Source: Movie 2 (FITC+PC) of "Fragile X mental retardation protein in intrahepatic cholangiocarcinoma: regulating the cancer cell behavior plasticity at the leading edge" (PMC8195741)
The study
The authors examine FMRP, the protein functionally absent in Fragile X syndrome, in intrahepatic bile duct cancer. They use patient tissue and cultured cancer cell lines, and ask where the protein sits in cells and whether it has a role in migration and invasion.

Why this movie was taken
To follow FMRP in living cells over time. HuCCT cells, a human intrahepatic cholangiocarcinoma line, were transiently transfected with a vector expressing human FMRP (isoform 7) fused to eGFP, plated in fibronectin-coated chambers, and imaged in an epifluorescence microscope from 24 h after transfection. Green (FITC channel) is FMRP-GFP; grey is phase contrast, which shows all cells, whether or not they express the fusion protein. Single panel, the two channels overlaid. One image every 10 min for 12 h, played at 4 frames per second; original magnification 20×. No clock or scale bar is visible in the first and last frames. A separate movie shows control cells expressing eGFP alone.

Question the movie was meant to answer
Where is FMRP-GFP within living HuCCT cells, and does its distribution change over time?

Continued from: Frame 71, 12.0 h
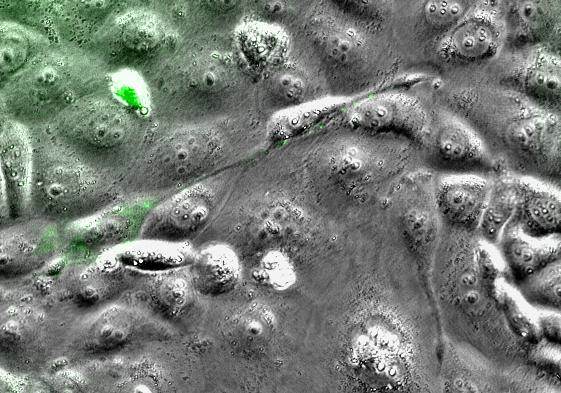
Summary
HuCCT cells behave as a cohesive but restless sheet: they pull on one another, round up, divide and spread lamellae over free substrate. A few carry FMRP-GFP, mostly in the cytoplasm. The elongated expresser extends an arm between its neighbours, moves toward open substrate until about 1.7 h, then stalls and retracts (3–5 h). Two compact assemblies, seen ahead of its nucleus by about 1.7 h, persist to 12.0 h. They draw together as the arm retracts and separate as it stretches again from about 6 h. From about 8 h its nucleus slides back with the sheet while its distal end largely holds, drawing the arm into a thread by 9.4 h. Specks appear at the base of the distal process at 9.4 h and reach farther by 12.0 h. The second expresser keeps one bright body beside its nucleus and spreads a granule-rich lamella on the opposite side until it leaves the field. One round non-expresser divides (1.2–2.2 h); of a neighbouring pair, at least one cell probably does (2.6–4.3 h). Another cell loses its tether at 4.3 h, leaving a mass that never respreads. Lamellae bridge the marginal gap by 10.3 h, and it is filled by 12.0 h.

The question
The movie answers this for a few cells. FMRP-GFP is cytoplasmic around a dimmer nucleus throughout; in the elongated cell the nucleus holds about a quarter to two thirds of the nearby cytoplasmic signal, least when the cell lies flat (about 9.9 h). In the control movie eGFP alone is three to six times brighter in the nucleus than in the cytoplasm and forms no comparable spots in intact spread cells, so exclusion and assembly depend on FMRP. Distribution does change: assemblies move with cell shape (5.5, 8.9 h), protein lies along the arm with a patch at its end (8.6–9.4 h), and specks enter the distal process (12.0 h). I see no sustained enrichment at the very front. Phase contrast hides part of the signal in the overlay, cell thickness still affects diffuse brightness, background haze falls by 40–50% over 12 h so slow fading is not evidence of loss, and brief nuclear passage would be missed.

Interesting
1. FMRP-GFP assemblies last for many hours, in three or more cells. In the elongated cell one stays near the nucleus while the other rides in the arm and returns to its base. They could be RNA granules, other condensates or overexpression aggregates. I am confident they are real assemblies, not of their nature. Endogenous tagging, RNA FISH, stress-granule markers and photobleaching would separate these.

2. The distal process holds its place while the cell body is carried away (8–11 h). It may have turned from a leading arm into an adhesive tether. I am fairly sure of the stretching and, since fluorescence joins it to the arm, that it belongs to this cell; I am less sure of the mechanism. A membrane label, paxillin imaging and laser cutting would test this.

3. One non-expresser, emerging from the dividing clump, stays round from about 4.3 h, then respreads by 7.7 h without visible division. Transient detachment or failed mitosis could explain it; I cannot choose. H2B and microtubule reporters would show whether it entered mitosis.

